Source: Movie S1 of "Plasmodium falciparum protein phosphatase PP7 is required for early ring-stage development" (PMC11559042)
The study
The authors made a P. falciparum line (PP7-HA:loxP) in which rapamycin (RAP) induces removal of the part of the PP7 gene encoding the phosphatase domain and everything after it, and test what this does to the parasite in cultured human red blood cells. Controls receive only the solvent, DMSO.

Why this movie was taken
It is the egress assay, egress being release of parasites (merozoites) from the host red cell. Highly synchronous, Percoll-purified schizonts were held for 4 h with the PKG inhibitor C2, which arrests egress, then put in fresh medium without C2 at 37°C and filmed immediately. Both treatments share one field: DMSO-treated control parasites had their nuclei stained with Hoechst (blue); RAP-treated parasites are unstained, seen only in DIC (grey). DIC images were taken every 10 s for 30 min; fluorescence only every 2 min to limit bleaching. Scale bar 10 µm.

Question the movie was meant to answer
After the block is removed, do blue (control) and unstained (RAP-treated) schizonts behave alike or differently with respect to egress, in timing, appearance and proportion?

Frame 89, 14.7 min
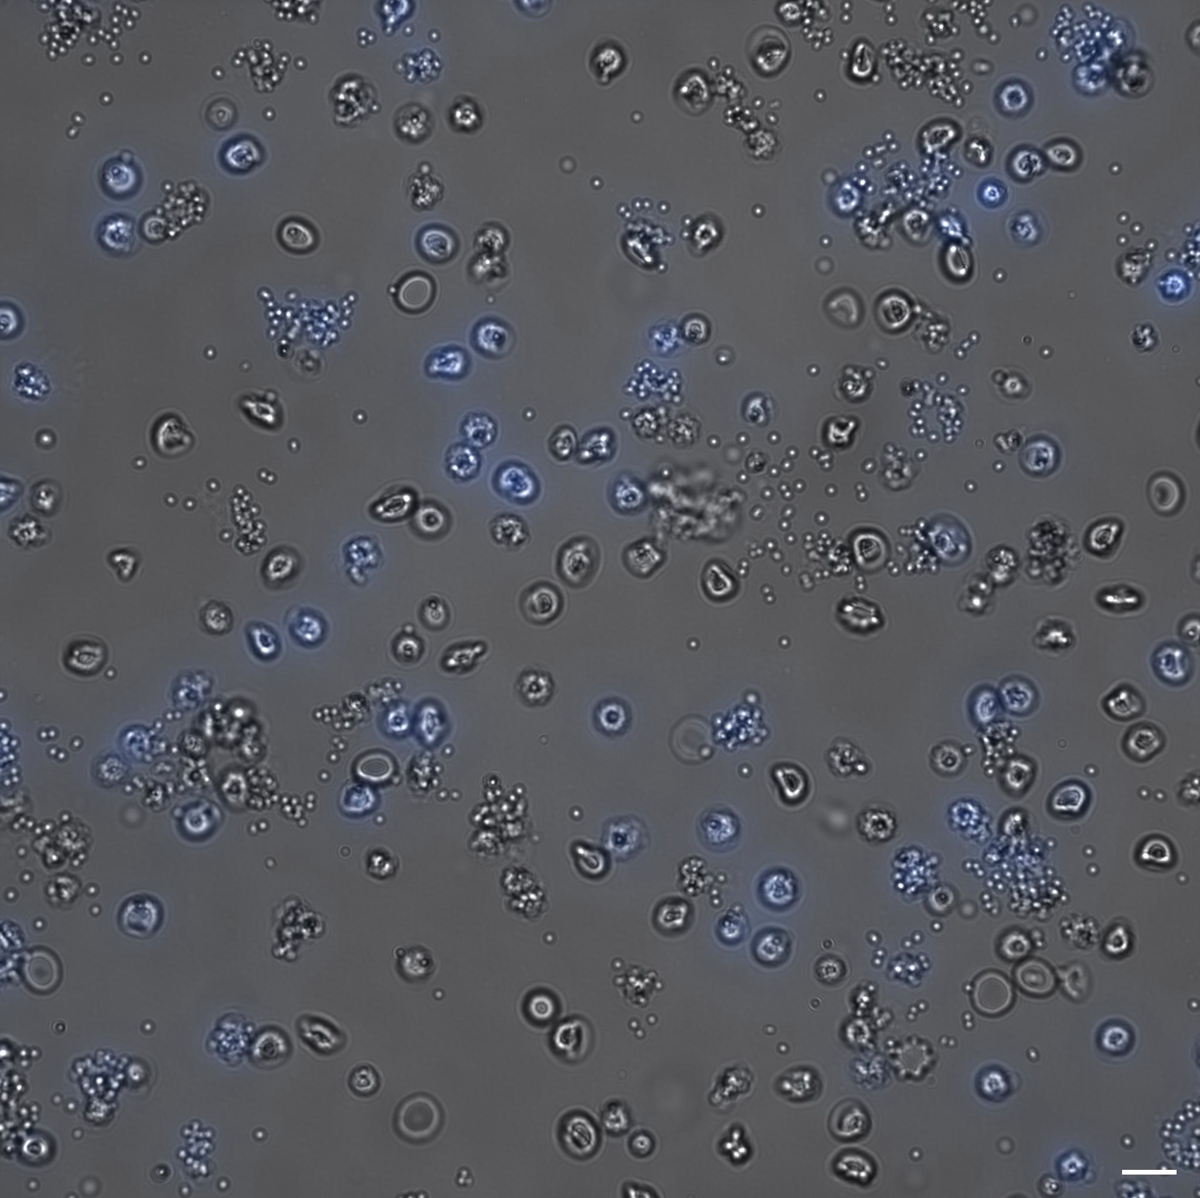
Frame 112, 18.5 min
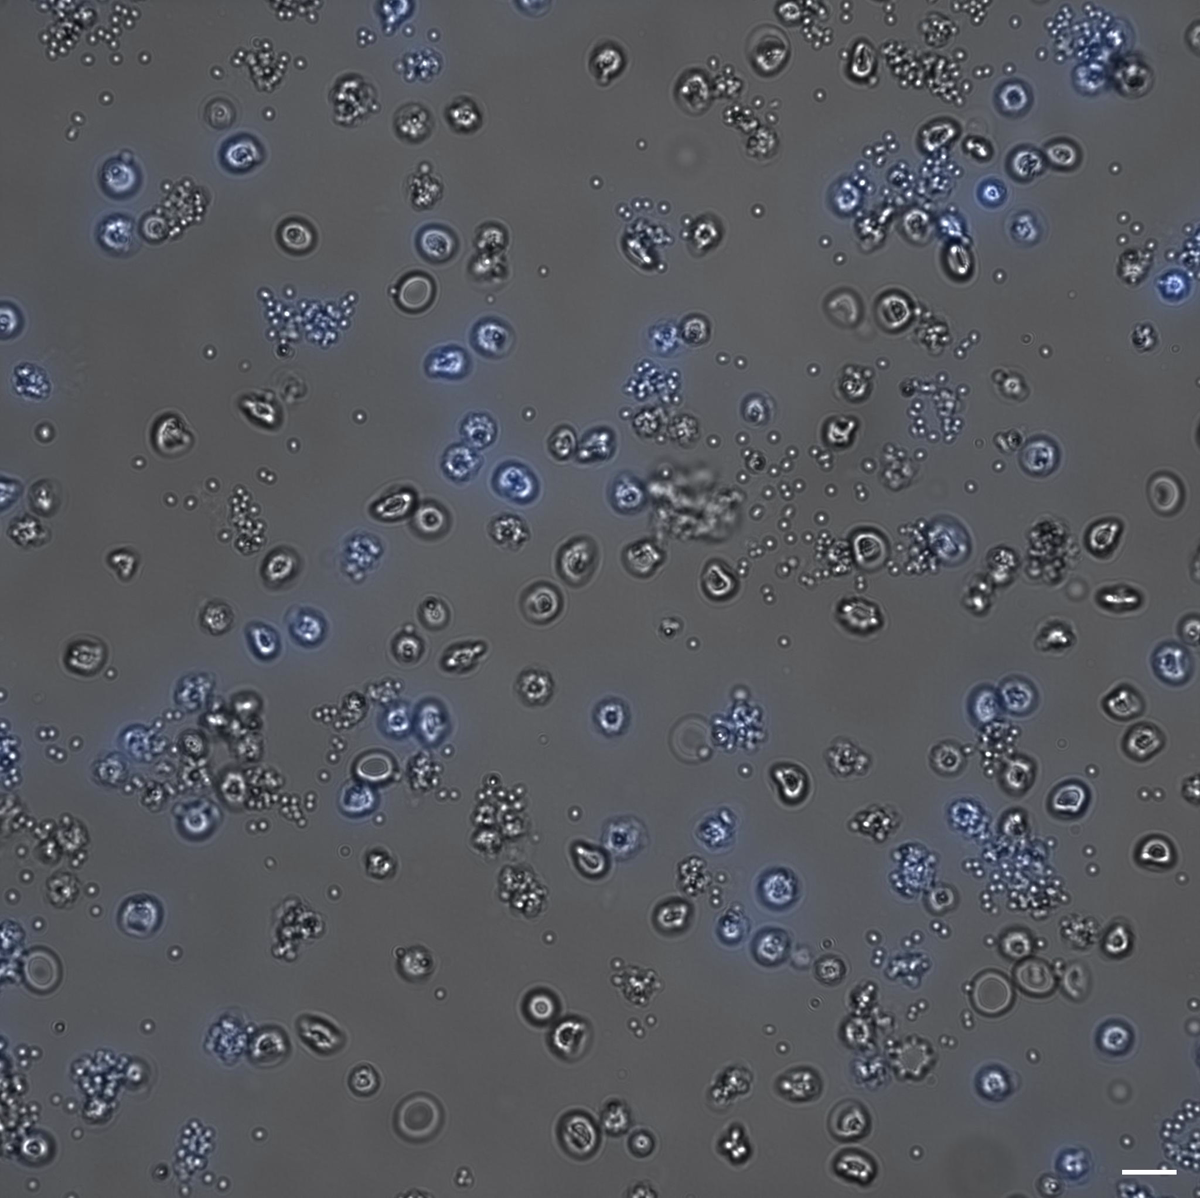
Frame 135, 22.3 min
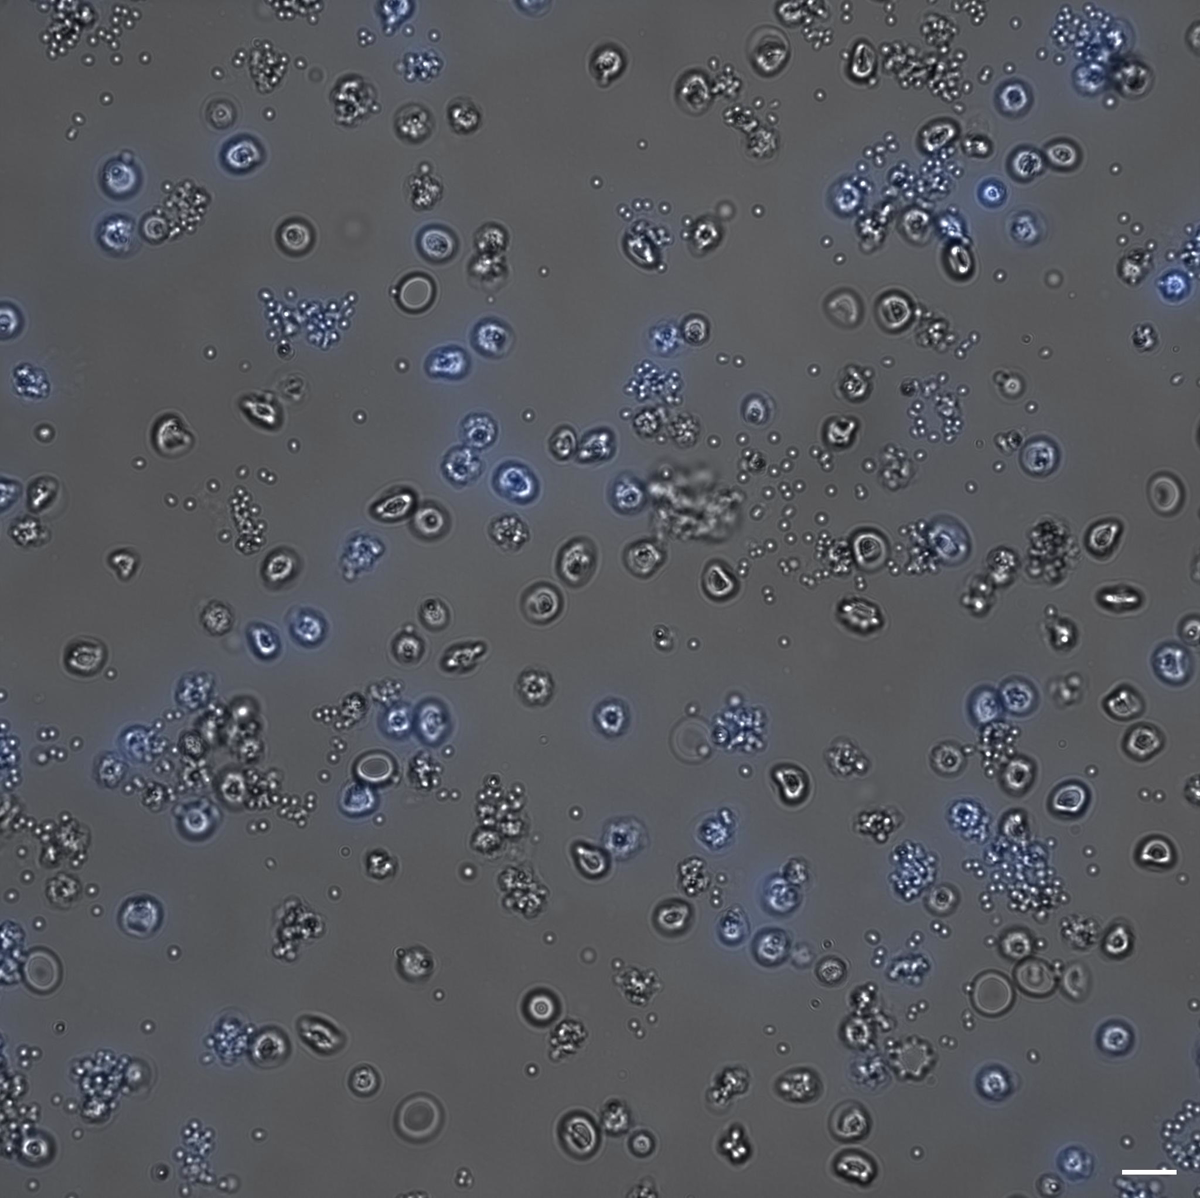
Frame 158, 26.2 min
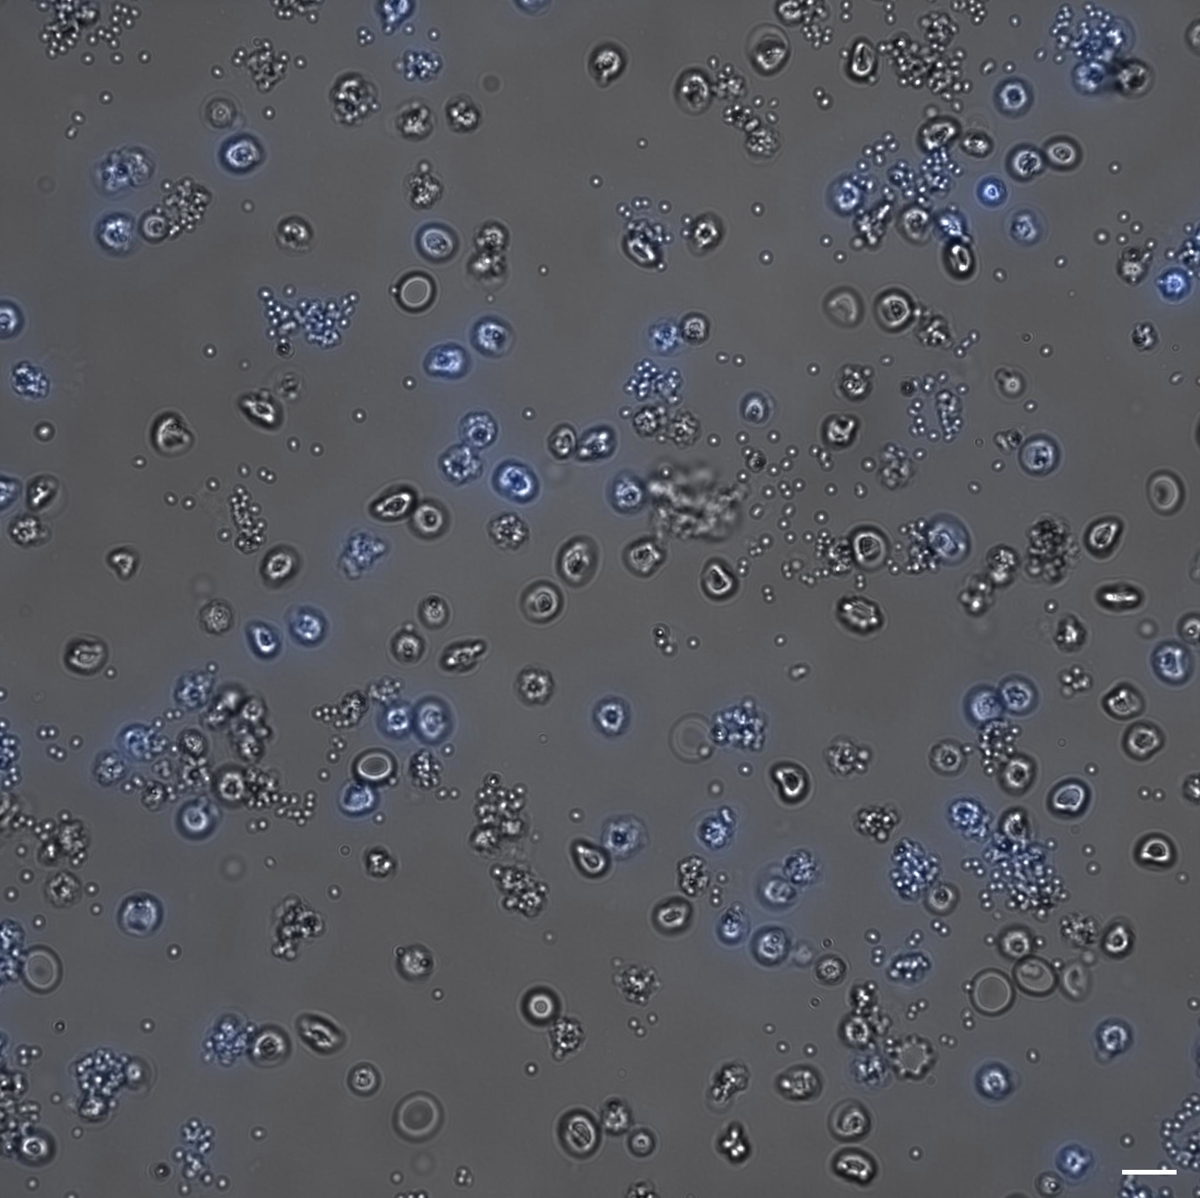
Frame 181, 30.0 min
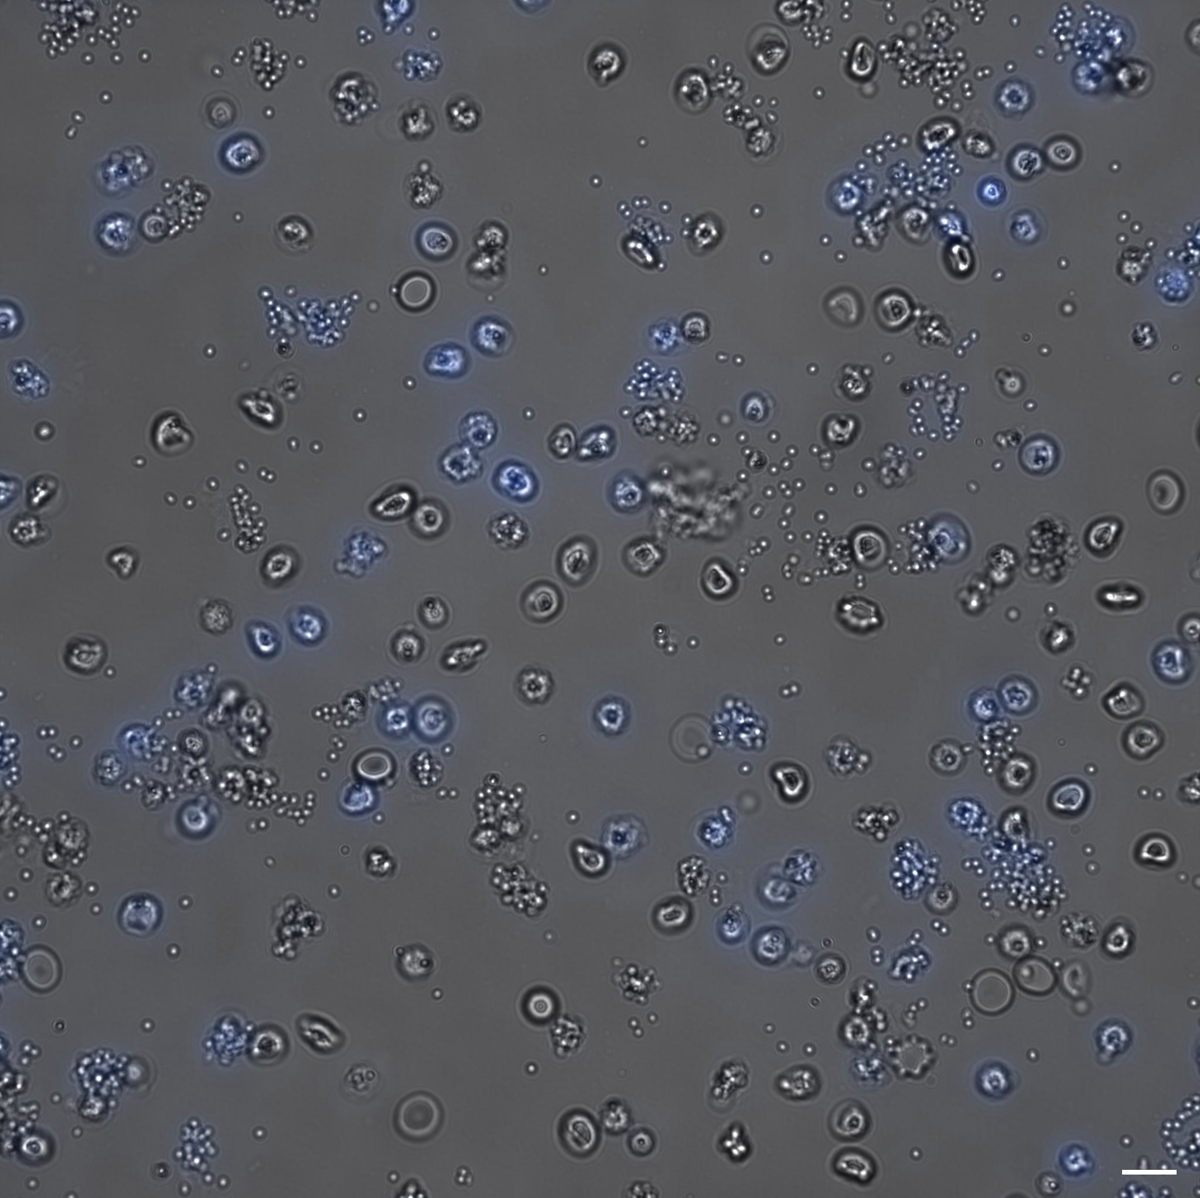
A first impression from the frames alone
Late egress tends to release merozoites as clumps, while early egress more often scatters them, in both lines. Seen: many schizonts opening between about 4 and 13 min throw merozoites across several cell widths. Most that open after about 15 min lose their rim yet leave a compact cluster that stays put to the end. The lower mid-field control even becomes smaller as it opens. Some early openings also clump, so this is a trend and not a rule. Known: dispersal needs proteolysis of both vacuole and host membranes plus loss of host skeletal tension. Inference: stragglers may run the cascade with too little protease or calcium drive to finish membrane breakdown. Immaturity, cumulative light exposure or growing adhesion to the glass could also explain it. Scoring only open versus closed would miss this.

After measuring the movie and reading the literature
Late-opening infected cells rarely release separate parasites
In this one film, none of 12 infected red cells that opened after 14 minutes scattered its parasites, and in 9 of them the host cell seemed to burst without any separate parasites coming out, so most are not clearly "late release"; the cause is untested.

The decisive tests for cause (membrane and protease markers, DIC-only filming) cannot be run on this movie, and there is no second movie. What follows concerns one field.

When the PKG block is lifted, mature schizonts normally swell the vacuole, break their membranes and throw out merozoites. The first reader saw late-opening cells leave compact clusters and suspected a weakly run cascade. The compactness is real; the cause cannot be told, and most late openings are not clearly egress.

All 193 segmented objects were followed and 68 clear openings timed. Scattering was scored in 38 of 56 openings before 14 min and 0 of 12 after (p=1.2e-5). Without edge cells it is 31/47 versus 0/10, and holds in each line, though with five late cells per line. Area covered after 3 min falls from 28.9 to 4.9 µm² (p=8e-5). Isolated cells agree.

It is a step, not a drift: within the first 14 min spread does not fall with time, and the earliest openings were often compact. What changes is event type. Nine of 12 late openings, against 5 of 56 early, look like lysis: the host rim vanishes within one or two frames, or a mass is extruded from a ghost, with no separate merozoites. Before opening, these cells move no more than intact neighbours (0.69), whereas isolated scatterers show more motion (1.31; p=0.007, overlapping ranges). Egress-like openings are a burst, 46 of 54 in frames 20-59.

Three results count against a simple "egress ends, lysis continues" account. Both measurable late egress-like cells, 141 and 172, are compact (2/2 versus 13/51, p=0.08; spread p=0.04). Lysis may rise late: a post hoc split gives about a threefold rate in frames 107-162 (p=0.024), though the 14 min split shows none (p=0.59). Late lysis is nominally commoner in Hoechst-stained cells (6/63 versus 3/92, p=0.16). Light damage therefore stays open, the more so because the blue channel refreshes every five frames rather than every 2 min. Immaturity is the other leading inference: extruded vacuoles from haemolysed cells are known in ionophore-treated immature schizonts (PMC3564835). PP7 is not implicated (7/63 versus 7/92).

The paper gives only egress percentages. Fig S2C, stills of this assay, could not be displayed. Figs 2, 5 and 6 do not show dispersal. Compact sites in untreated cultures are known, about 18% (PMC5612957); SERA5-null clustering goes with early rupture (PMC5500368). What remains is modest: open/closed scoring can mix lysis with egress.

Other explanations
Percentages are for the main cause of the late compact openings and refine the 65% above; they overlap.
1. Weak egress cascade in stragglers (first reader), 15%. For: 141, 172 compact, with motion above intact median (late compact/edge cells 1.30-1.75, n=3). Against: 9/12 late openings show no separate merozoites and no raised motion as a group. Protease and calcium unmeasured.
2. Cumulative light damage, 25%. For: post hoc late rise in lysis (p=0.024); late lysis 6/63 Hoechst-stained vs 3/92 unstained points that way but p=0.16; blue channel refreshes every 5 frames (50 s), not the stated 2 min, so exposure or time base may differ from Methods. Against: lysis also occurs early and in unstained cells; late onsets are not locked to refresh (mod-5 counts 2,2,3,2,5), a weak test.
3. Immature schizonts, 35%. For: 140 and 19 resemble vacuoles extruded from haemolysed cells in A23187-treated immature schizonts (PMC3564835). Against: stage not measured.
4. Adhesion to glass, 5%. Predicts separated but stationary merozoites; 9/12 show none.
5. PP7 loss, <3%: all lysis 7/63 DMSO, 7/92 RAP, p=0.57.
6. Crowding, edge or focus artefact, <3%: effect holds in isolated, non-edge cells.

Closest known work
Nearest: PMC5612957 (passages opened): merozoite clusters at 17.7% of control egress sites and 56.5% with heparin. Same: compact release is ordinary without treatment. Differs: no relation to rupture time in the passages read.
PMC3564835 (passages opened): A23187-treated immature schizonts with swollen vacuoles extruded from haemolysed erythrocytes. Same: form of 140 and 19. Differs: drug-induced.
PMC5500368 (passages opened): same washout assay; SERA5-null schizonts rupture EARLY and trap merozoites in clusters; controls scatter; about 35% rupture. Same: clumped versus scattered contrast. Differs: opposite timing, mutant.
PMC8167364 (passages opened): SERA6/MSA180; no timing-dispersal relation there.
PMC11731718, PMC4608996, PMC13183284: search results only.
Left as new: in one field, the loss of scattering after about 13 min and the predominance of lysis-type openings thereafter.

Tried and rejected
Automatic space-time change peaks gave hundreds of candidates, many visibly settling cells or moving merozoites; replaced by filmstrips of all segmented objects, which can miss crowded or late-settling cells. A gradual time-spread relation within the early period: not found. Locking to fluorescence refresh: not found. Excess of late lysis in stained cells: not significant (p=0.16). Constant lysis background: my first reading, weakened by the post hoc late rise (p=0.024), so withdrawn as a claim. "Quieter than intact cells before lysis": withdrawn; they resemble intact cells. Failed calls: 1, 4, 30, 35.

